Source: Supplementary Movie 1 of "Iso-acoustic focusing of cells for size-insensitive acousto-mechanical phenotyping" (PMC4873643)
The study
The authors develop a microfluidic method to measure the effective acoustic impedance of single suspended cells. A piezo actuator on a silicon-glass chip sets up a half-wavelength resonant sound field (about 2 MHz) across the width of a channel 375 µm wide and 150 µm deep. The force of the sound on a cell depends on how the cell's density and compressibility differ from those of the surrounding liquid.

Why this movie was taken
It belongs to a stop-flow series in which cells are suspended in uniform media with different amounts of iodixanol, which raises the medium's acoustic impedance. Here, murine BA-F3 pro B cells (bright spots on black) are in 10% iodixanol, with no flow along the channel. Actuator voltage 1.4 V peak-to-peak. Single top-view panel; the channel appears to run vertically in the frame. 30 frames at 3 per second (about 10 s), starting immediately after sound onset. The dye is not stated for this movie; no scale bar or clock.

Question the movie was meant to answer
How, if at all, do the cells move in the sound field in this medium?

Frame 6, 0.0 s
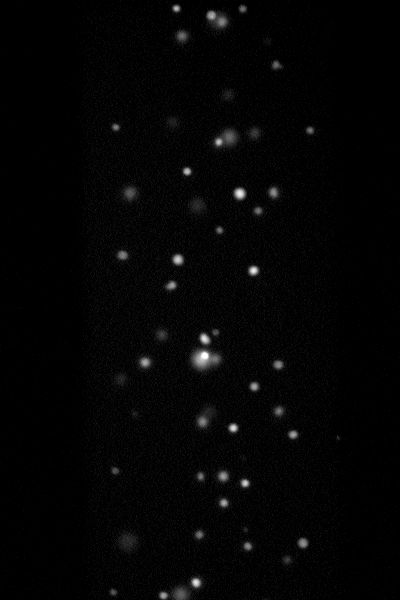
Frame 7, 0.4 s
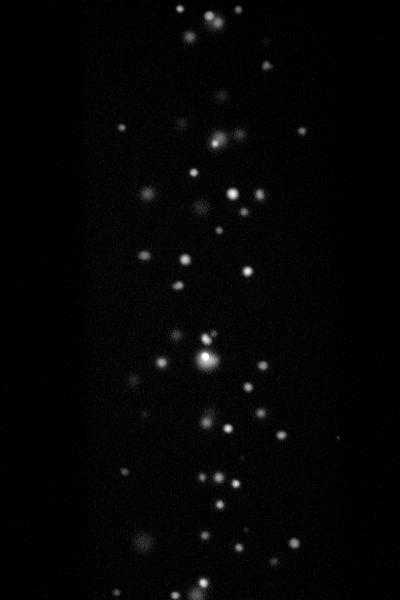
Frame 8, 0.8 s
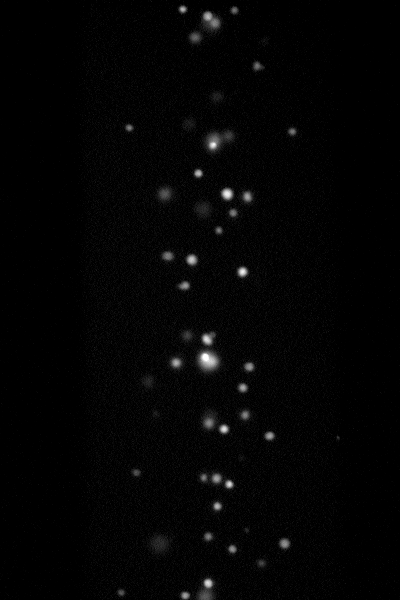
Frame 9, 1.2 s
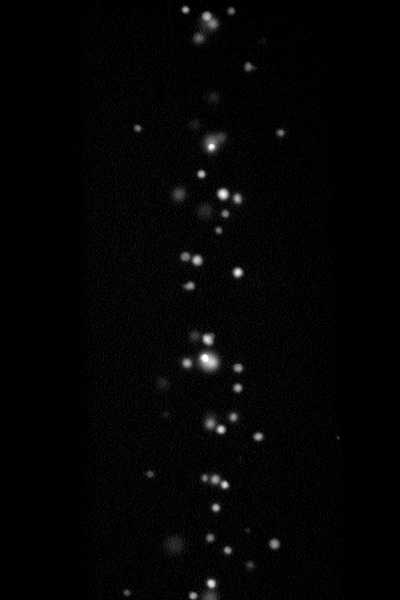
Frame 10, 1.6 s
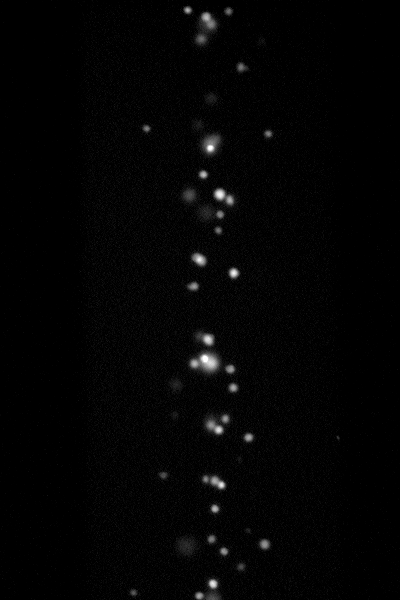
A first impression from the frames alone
The fastest cell hardly drifts along the channel, so it is an exception to the depth explanation. The notes favour depth because faster cells usually drift more along the channel. This cell covers about two thirds of the way to the node in 1.2 s. By eye its tan(kx) factor is about 0.55 per frame, roughly twice the rate of the outermost stragglers, yet its drift along the channel is only about a pixel. Low drift should mean a place near floor or roof, where drag is high. A larger body, an end-on or adhering doublet (force rises with volume, drag only with length), or higher impedance would explain it better. Its stretched shape fits a doublet as well as motion blur. A nearby moderately sharp cell lower on the same side also focuses fast with little drift.

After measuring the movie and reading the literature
Fastest cell is round; its cause stays open
One cell is pushed to the channel centre about twice as fast as a typical neighbour, but it is round before the sound starts and looks stretched only through motion blur, and this movie cannot decide whether depth, size or cell material makes it fast.

What cannot be done comes first: this top view does not give true depth, true size or nuclear number, so the cause of the cell's speed is not settled. A check run at review also went against my earlier size explanation.

What is seen. Sound begins between frames 3 and 4. One cell near the left wall then follows the half-wave law at 0.61 per frame, rank 1 of 17 jointly fitted cells, and overtakes a brighter neighbour. The median of 19 tracked objects is 0.27. Several other cells reach 0.40-0.50, so the lead over the next fastest is about a quarter.

The stretched shape is not a doublet's outline. In the silent frames the cell is round (axis ratio 1.04); it widens along its path with speed, narrows as it slows, and keeps its light. An exactly end-on doublet would also look round, so that version is only made less likely. One doublet-like body nearby was slow and another elongated one was not, so two bodies decide nothing.

The drift claim is half right. Before sound the cell drifts 0.54 px/frame, mid-range, though it lies near a side wall where flow is slow. After onset it drifts 0.45, less than 8 of 15 comparison cells. Three other fast left-side cells in the same stretch also drift little, so post-onset drift reflects place as well as depth.

Is it an exception to depth? On 2 of 3 gauges, yes: excess 1.83-fold (z=3.7) against silent drift and 2.14-fold (z=2.8) against later drift. Against silent drift corrected for the side wall, no: 1.27-fold, z=1.2. That correction is very sensitive to wall position and predicts a rise in drift that is not seen.

Is it a larger body? Its optical radius, 6.8 um, is third of 16, and rate over radius squared ranks second, inside the range. But among the other 15 cells size does not predict rate (rho=-0.02; exponent 0.01 +/- 0.37), so the movie does not demonstrate the size effect that theory and the paper state. Size may contribute; it is not shown.

The paper displays this cell in Supplementary Fig. 3a, plots the spread in 3d (probably without this short track), and shows velocity outliers of about 1.5 times the median peak for beads of one size in the same medium. Wall drag and contrast variation are known from bead work.

Verdict: a real fastest cell, 1 of 17, round at rest. Ordinary variation is the best guess at about 50%; high contrast or a hidden doublet remain open. The other two movies cannot test it. Depth-resolved imaging with a DNA stain would.

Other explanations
1. Higher acoustic contrast (denser or stiffer cell), about 20%. Would give the 1.4-2.1-fold excess left by two gauges; no direct test exists in this movie.
2. End-on doublet, about 12%. For: a vertical pair looks round, and about 1.4-fold gain is expected (recalled theory, not computed). Against: round outline, total light 9,000 within the range of other cells, no lasting elongation on slowing. A doublet-like body nearby (axis ratio 1.32) turned across the channel within about two frames and was slow at 0.20, but that is 1 body; another elongated one (1.23) kept its orientation and ran at 0.36. So neither rules a doublet out.
3. Other or mixed causes, about 18% together: lengthwise flow or field structure that breaks drift as a depth gauge (four fast left-side cells at y=190-361, target included, drift only 0.13-0.45 after onset while several others speed up). A strong local hot spot is unlikely: 3 of 3 cells at the same height are slow for their size, although they lie closer to the node and may be near the floor.
4. Streaming or attraction to the neighbour, under 3% each: peak speed about 100 um/s against a hand estimate of 2-3 um/s for streaming; the rate is already steady when the neighbour is about 60 px away.
5. Tracking or display artefact, under 2%: 0.3 px fit, constant light, no repeated frames.

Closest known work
Nearest: PMC10339281 (opened). Same: mobility from a half-wave fit in a channel 150 um high, Faxen wall-drag correction (only 1.035-1.072 at mid-height for 5 and 10 um beads), more than 25% variation in contrast. Differs: beads, known sizes, levitated to mid-height. PMC4873643 (source, opened): size rule and velocity spread in this medium; does not single out this cell. PMC7074662 (opened): same force balance and short-range secondary forces; differs in using fixed silica beads. PMC4819226 (abstract only): single-cell acoustic compressibility. Left as new: only that 1 round cell in this movie is the fastest, with its cause unassigned.

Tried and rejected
My own first claim that size largely explains the speed: withdrawn, because size does not predict rate in the other 15 cells. Elongated body as cause of the stretch: rejected by the silent frames and the blur test. Total light as a size proxy: no relation to rate (rho=0.02, n=17). Post-onset drift as a clean depth gauge: doubtful, differs between places. Side-wall correction as proof of mid-depth: rejected, too sensitive to wall position. Focus as a depth gauge: not used, since blur does not say above or below and the focal plane is unknown. The first automatic pass missed several fast cells; seeded fits recovered them. The faint cell at (115,411) lost light in a check and its drift is not used. The size test leaves out strongly blurred cells, and includes only 3 other cells at 0.39 or faster.

